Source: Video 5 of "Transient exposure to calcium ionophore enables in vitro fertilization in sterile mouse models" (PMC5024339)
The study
The authors take sperm from the cauda epididymis of normal mice and of several knockout mouse lines, incubate them in a medium that supports capacitation (the changes that make sperm able to fertilize), with or without a 10 min exposure to the calcium ionophore A23187 that is then washed out, and compare their movement and in vitro fertilization.

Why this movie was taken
It is the non-treated condition for the Adcy10 knockout; a separate movie shows ionophore-treated sperm of the same genotype. Adcy10 encodes soluble adenylyl cyclase (sAC), the major source of cAMP in sperm. Single greyscale transmitted-light view, no fluorescent marker and no labels. Sperm are in a 100 µm deep chamber at 37 °C, filmed with a 20x objective on an inverted microscope. Methods give a 15 s recording; no clock or scale bar is shown. The time after incubation is not stated for the movie itself.

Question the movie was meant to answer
How do sperm lacking Adcy10 behave without ionophore treatment: do they move, how many, and in what pattern?

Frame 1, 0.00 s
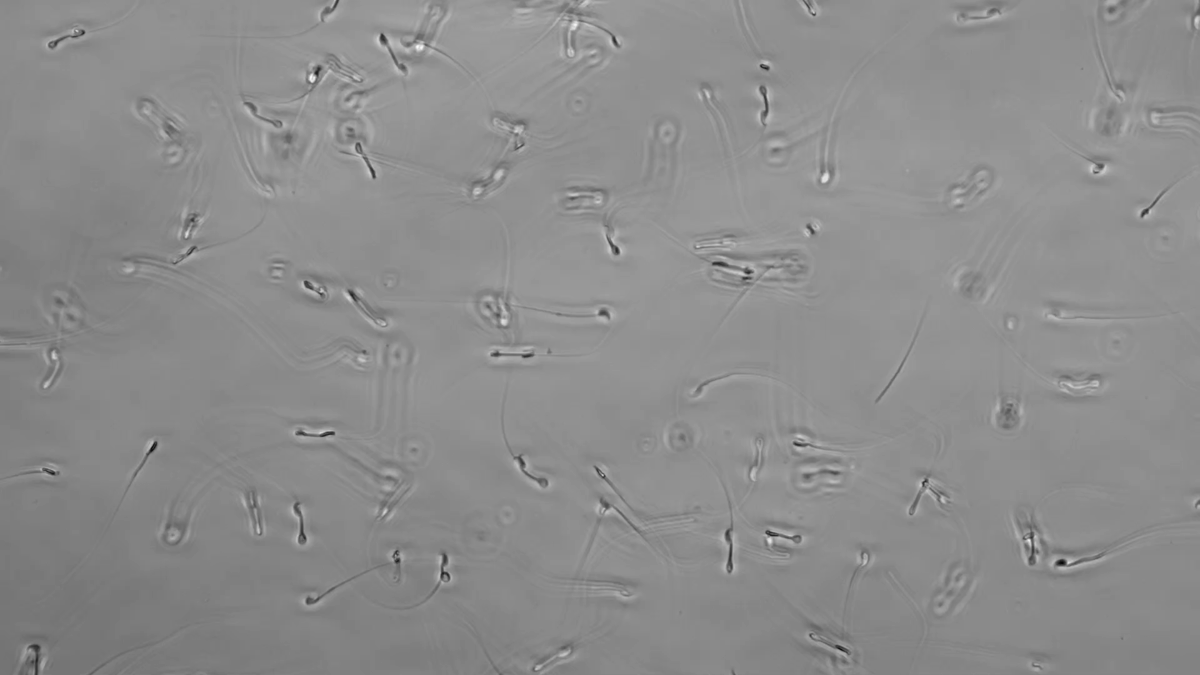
These are mouse sperm from the cauda epididymis, each with a small hooked head, a mitochondria-packed midpiece and a long flagellum whose dynein motors bend the axoneme using ATP. In normal sperm, bicarbonate and Ca2+ stimulate soluble adenylyl cyclase, cAMP rises and PKA phosphorylates flagellar proteins. This quickens the beat within minutes and, over the longer course of capacitation, supports hyperactivation, the deep, asymmetric bending that also needs Ca2+ entry through CatSper channels. Sperm lacking Adcy10 have lost the main source of that cAMP; in other studies they only twitch or vibrate in place and fail to fertilize in vitro (PMC10160483, PMC11855772). This untreated sample sets the baseline for asking whether a brief Ca2+ ionophore pulse can bypass the missing signal.

Dozens of sperm lie through the depth of the chamber, many out of focus. Some are straight, with the head leading into midpiece and tail. Many others look like dumbbells: the hooked head sits at the end where the thin tail leaves, and the free end is a small knob about one midpiece length away. These flagella are probably folded back in a hairpin near the midpiece-principal piece junction, a shape described in other mouse mutants with a retained cytoplasmic droplet (PMC9941515). A single frame cannot separate a stalled flagellum from one caught mid-stroke, so motility is still open.

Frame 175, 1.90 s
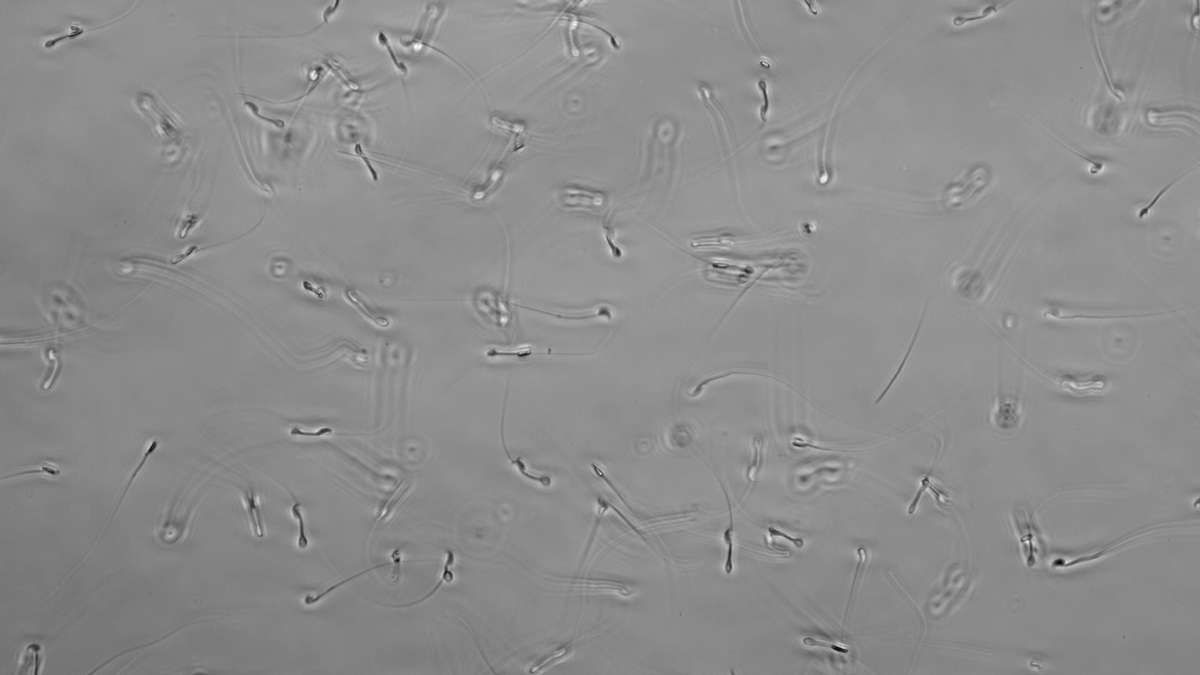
Without sAC, these sperm beat but hardly travel: about half of the cells vibrate in place throughout these two seconds, while essentially none leaves its neighbourhood. In other studies, normal progressive mouse sperm cover roughly a body length in that time.

The vibrating cells, most of them the folded, dumbbell-shaped ones, rock their free end through about ten degrees some four to eight times a second. The thin tail behind sways with it by about a third of a head length. Straight neighbours and a headless tail piece stay still through the same period, so jostling or flow is not the cause: dynein in these axonemes is bending the flagellum. Beating needs ATP, so at least these cells are alive enough to supply it.

The rate is not especially low, since resting wild-type mouse sperm beat at 2-3 Hz and bicarbonate raises this to about 7 Hz or more (PMC2991337). The missing cAMP-PKA drive therefore probably shows here mainly as bends too small to propel the cell. No cell makes the large, whip-like excursions of hyperactivation.

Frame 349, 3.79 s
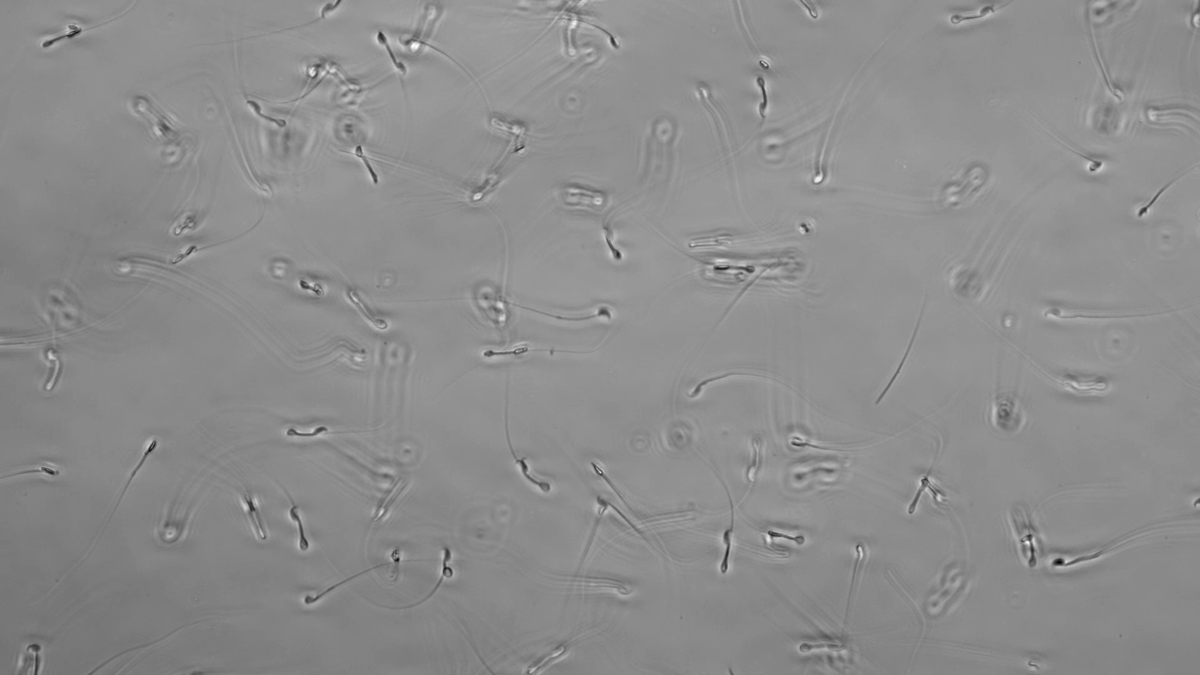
Without sAC, the sperm keep vibrating on the spot: about half of the cells still rock several times a second, so this is a sustained weak beat and not a pause between bouts of swimming. No cell travels as much as a head length.

Two slow movements lie on top of the beat. Out-of-focus, non-beating cells slip together by about a tenth of a head length, as gentle fluid drift would carry them. The folded, beating sperm move differently: they creep by up to about a third of a head length, in different directions, mostly with the loop in front and the tail trailing. Drift cannot send neighbours in opposite directions, so their own flagella are probably producing a trace of thrust.

Axonemes without sAC-derived cAMP can thus still beat and push slightly, but neither a strong propulsive beat nor hyperactivated bending appears. A folded flagellum probably also wastes some of the thrust, so the weak advance cannot be blamed on missing cAMP alone.

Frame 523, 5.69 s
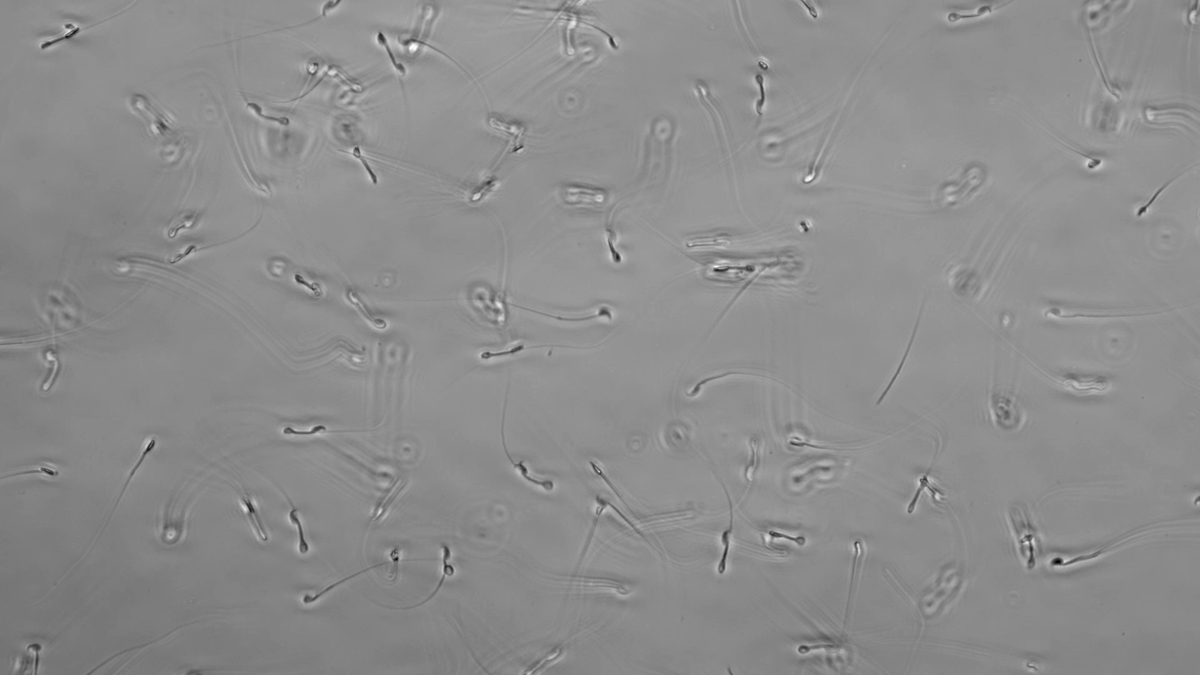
The sAC-null sperm go on beating feebly in place, and where a tail lies in focus the beat can be recognised as a real flagellar wave. In a folded sperm just below the middle of the field, the tail sways from side to side about six times a second, and the sway reaches each point later the farther it lies from the head. The bend runs down the visible tail in less than a tenth of a second. A wave travelling away from the head is active dynein work along the axoneme; a tail rocked by flow would not show it.

The bends are small, about a third of a head length from side to side, which explains why the cell gains so little ground. A straight sperm near the centre likewise beats about seven times a second while its head stays put, probably held at the glass.

Other straight sperm keep head and tail still. Stillness alone cannot tell living but unstimulated sperm from dead ones. A few folded cells also tilt or change focus slowly as they beat, probably by rolling.

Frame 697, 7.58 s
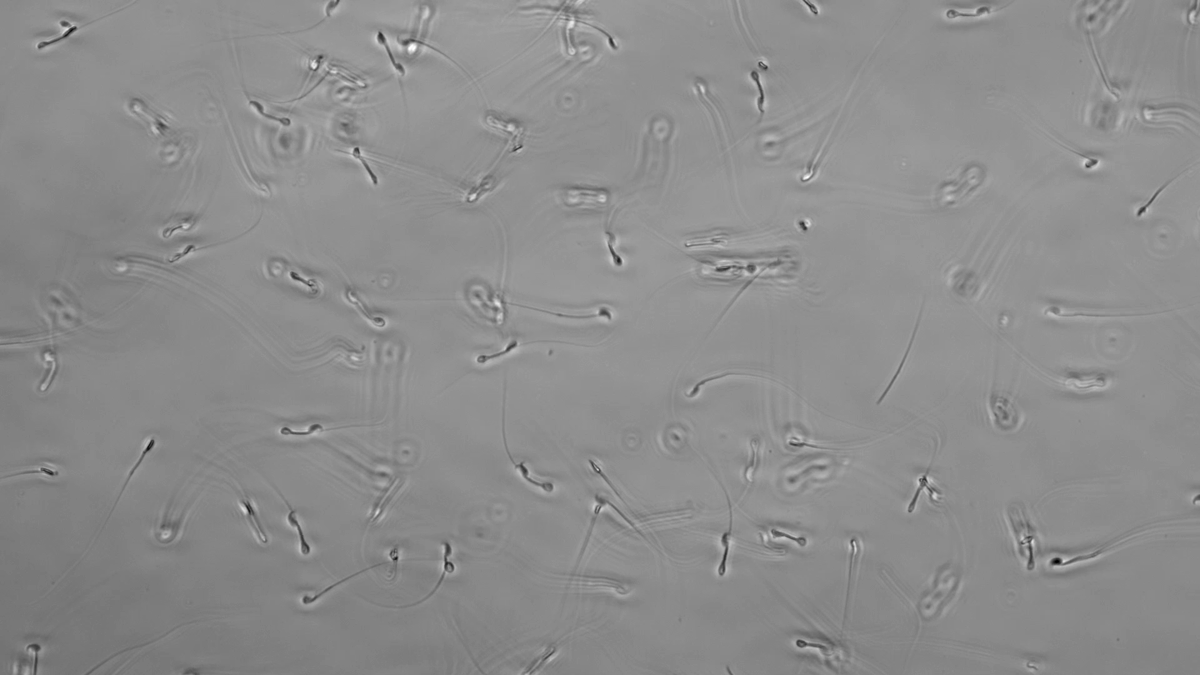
The sAC-null sperm still vibrate without swimming away, and two behaviours stand out. Most folded sperm in focus keep rocking through about ten degrees several times a second. Most straight sperm in focus keep head and tail still, perhaps because their heads are stuck to the glass or because those cells are dead or fully quiescent.

The slow advance also fits flagellar thrust: folded sperm with different headings creep in different directions, mostly with the loop leading and the tail trailing, by up to about a third of a head length in this interval. Non-beating floaters share one small drift instead.

A folded sperm near the middle of the field turns gradually by some seven to ten degrees while its faster rocking continues. Uneven bending on the two sides could steer it, and rolling or drag on its tail could contribute. The population has therefore neither strengthened nor lost its feeble beat, as expected if too little cAMP reaches PKA to build larger bends.

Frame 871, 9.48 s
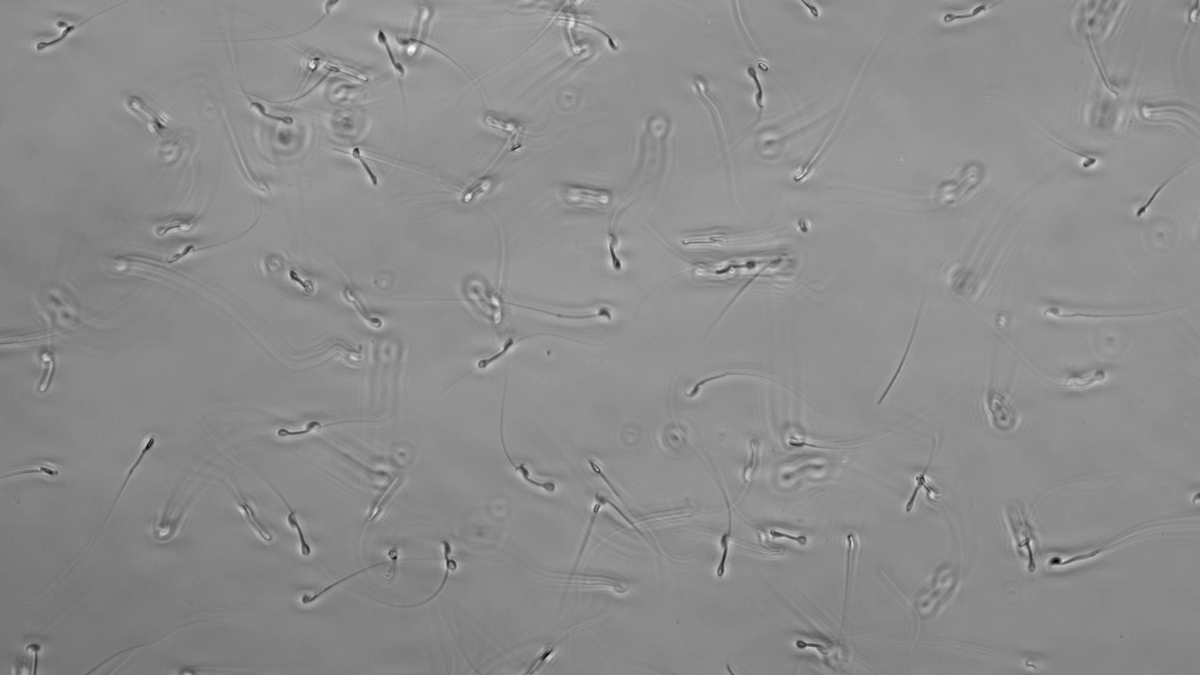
The sAC-null sperm continue their weak beat through 9.48 s: roughly half of the cells still vibrate, and none covers more than a small part of its own length. The beating is no longer plausibly a brief twitch, because the same cells have kept it up for almost ten seconds, so their ATP supply and dynein motors are working.

The folded sperm near the middle of the field keeps turning, its average heading changing by about six degrees over this interval. Its head and loop also rock back and forth by about eight degrees several times a second, so any two widely spaced views exaggerate or hide the slow turn. It creeps with the loop in front, by about a quarter of a head length.

What the cells probably lack is the cAMP-PKA drive that enlarges this vibration into a swimming stroke. Whether a Ca2+ pulse could supply that strength cannot be judged here.

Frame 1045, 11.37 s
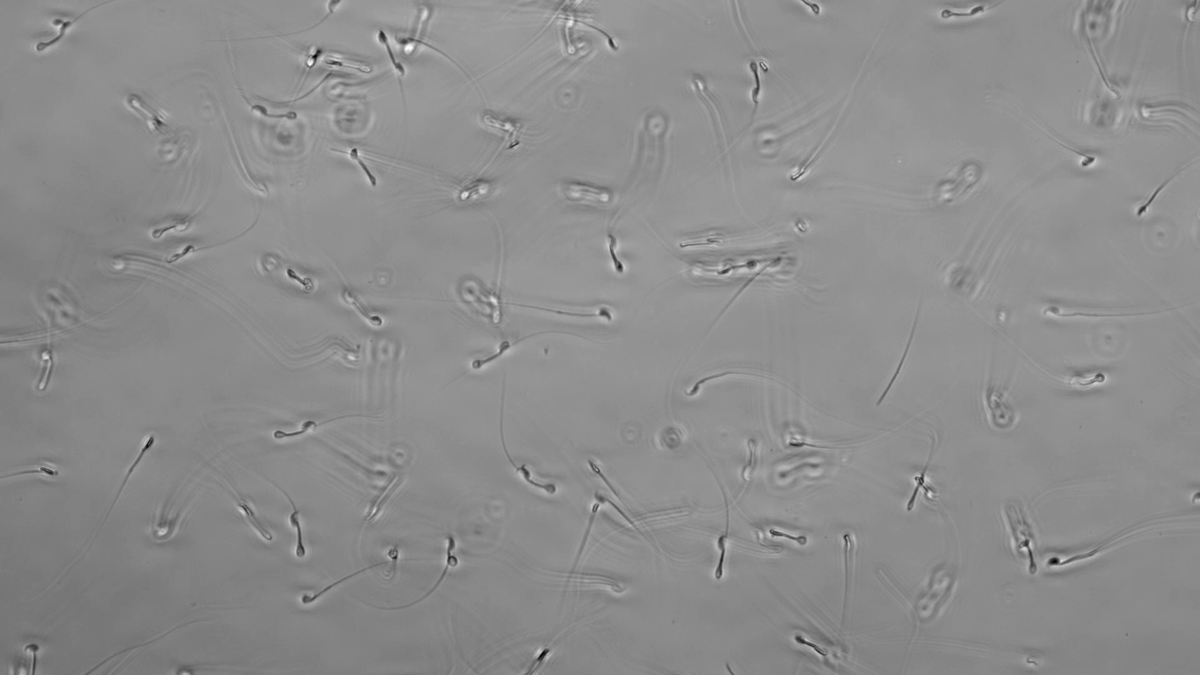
The sAC-null sperm hold the same pattern through 11.37 s: about half vibrate in place, and folded, beating cells edge slowly away from their trailing tails in different directions, each by a small part of a head length.

The sperm near the middle of the field shows why the beat is easily missed. It goes from steep to shallow within less than a tenth of a second and is steep again about a quarter of a second later, repeating this through the interval as its tail flexes behind it. The swing of roughly ten degrees is therefore an active beat on top of a slow turn, which now adds only a few degrees. A tethered cell rocked by drift would not reverse so fast while nearby straight sperm stay still.

Elsewhere, one sperm at the right rolls into clearer profile and a head in the upper left cluster sharpens, which is slow rolling added to the beat. Without sAC-derived cAMP, then, the axonemes cycle but do not develop bends large enough to swim.

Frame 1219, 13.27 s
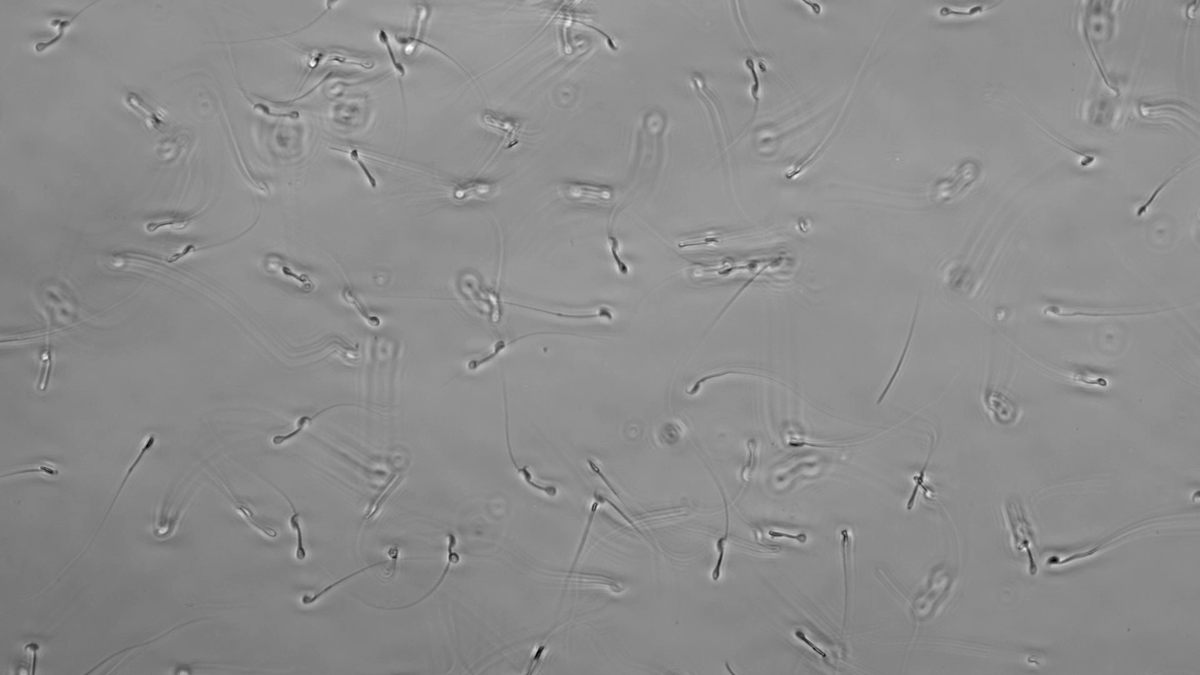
The sAC-null sperm still do not swim away at 13.27 s, but about half keep vibrating. The folded sperm in the lower left shows the beat especially well in this interval: its head and loop rock repeatedly through roughly thirteen degrees several times a second, more than the five or so degrees seen in it earlier, as its tail comes into view as an arch.

Beneath that rocking, its average heading tilts by about seven to nine degrees. The larger apparent swing may mean stronger bending, or only that the cell has rolled so that its beat plane lies flatter in the image. The arched tail favours some rolling, because a longer stretch of it is now in focus.

This cell also creeps onward with its loop leading, by about a third of a head length. Its neighbours do much the same in their own directions, so it is a clear example of the common behaviour, not an isolated twitch. The bends stay too small for a swimming stroke, as expected with little cAMP-PKA drive.

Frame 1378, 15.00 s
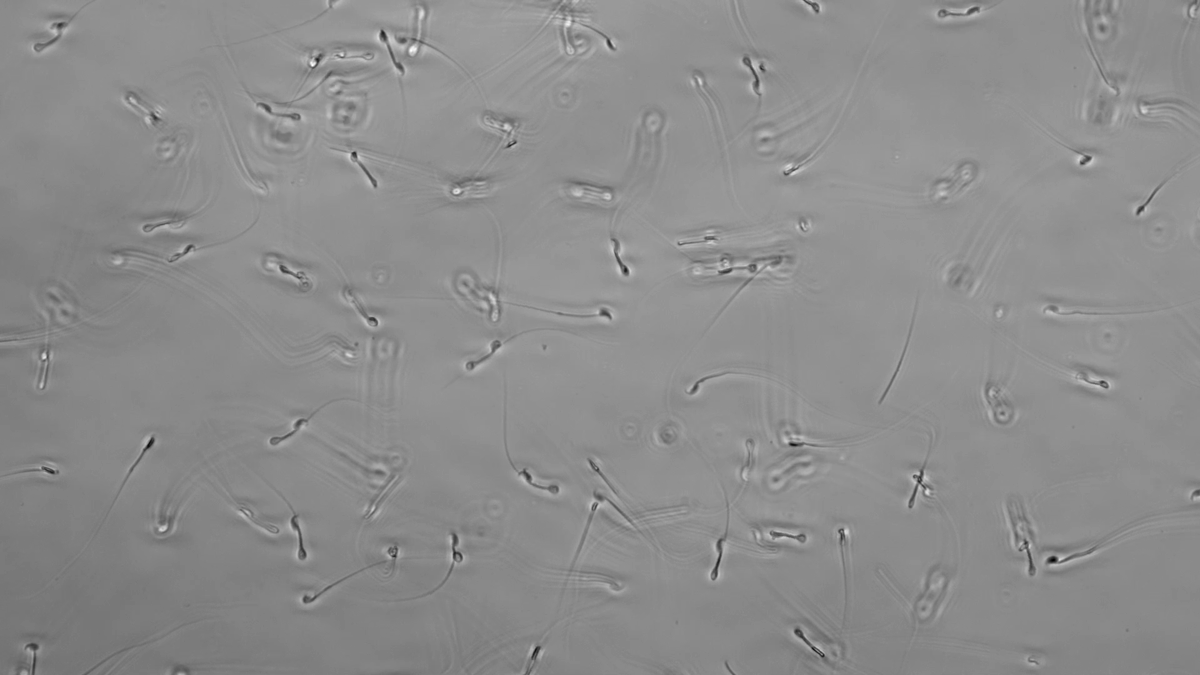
The sAC-null sperm end the recording as they began, beating weakly and going almost nowhere: about half of the cells still vibrate through 15.00 s. The folded sperm in the upper middle rocks by about eleven degrees some six times a second, so its tilt between two views is mostly beat phase. The lower-left sperm keeps swinging through about fifteen degrees, so its beat has persisted and not faded.

Over the whole 15 s, folded, beating sperm have crept up to about one head-and-midpiece length, mostly loop first and in different directions. Non-beating floaters have moved about a head length or less in one shared drift. A few of the beating cells thus propel themselves slightly, but at only about a tenth of a head length per second.

None is vigorously progressive or hyperactivated. The axonemes are assembled and powered, and probably lack the cAMP-PKA drive for larger bends. Whether the still, mostly straight cells are alive, and whether a Ca2+ pulse would help, needs viability staining and the ionophore-treated movie.

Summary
Mouse sperm swim when dynein motors slide axonemal microtubules, and sAC-derived cAMP, acting through PKA, normally speeds and strengthens that beat. These untreated Adcy10-null sperm are not paralysed. In every interval from 0.00 to 15.00 s about half of the cells vibrate in place, rocking through roughly ten degrees about four to eight times a second, and where tails are in focus small bends travel away from the head. The bends are only about a third of a head length wide. Many cells are folded in a hairpin, and most of the beating ones have this shape. These creep mostly with the loop in front and the tail trailing, by up to about one head-and-midpiece length in 15 s and in different directions, while non-beating floaters share a smaller drift. Most straight cells in focus stay still, probably stuck to the glass, dead or quiescent. The axonemes are assembled and powered, but probably under-stimulated.

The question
Untreated Adcy10-null sperm do move, but barely travel: roughly half of about 70 measured sites, each mostly one cell, show a persistent weak beat, and none is vigorously progressive or hyperactivated. The pattern is vibration on the spot with very slow creeping, which agrees with the vibratory movement reported for other sAC-null sperm (PMC10160483, PMC11855772). The movie answers this clearly only when played at speed; stills such as 0.00, 7.58 and 15.00 s show the lack of travel but hide the beat. The half is probably a minimum, because out-of-focus cells and very small bends are easily missed. The movie shows neither cAMP nor the viability of the still cells. In the companion movie of ionophore-treated sperm of this genotype, several cells cross much of the field, so the mutant flagellum can swim; this movie alone could not show that.

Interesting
First, many cells look like dumbbells because the flagellum appears folded back: the hooked head lies where the tail leaves, and the free knob is probably the bend near the annulus, perhaps with a retained cytoplasmic droplet. Hairpins occur in other mutants with failed droplet removal (PMC9941515), but osmotic stress during handling could also cause them. High magnification beside wild-type littermates, with a droplet or septin marker, would tell.

Second, the beat rate is not obviously low compared with the 2-3 Hz of resting wild-type sperm (PMC2991337); the bends are small. Loss of cAMP may therefore limit bend size more than cycling, although folding could also restrain the flagellum and waste thrust. Comparing straight and folded cells, with and without permeable cAMP and at a higher frame rate, would separate these.

Third, beating cells are mostly folded and still cells mostly straight. Straight heads may simply stick to the glass more, or the still cells may be dead. Viability dye and a non-stick chamber would test this.

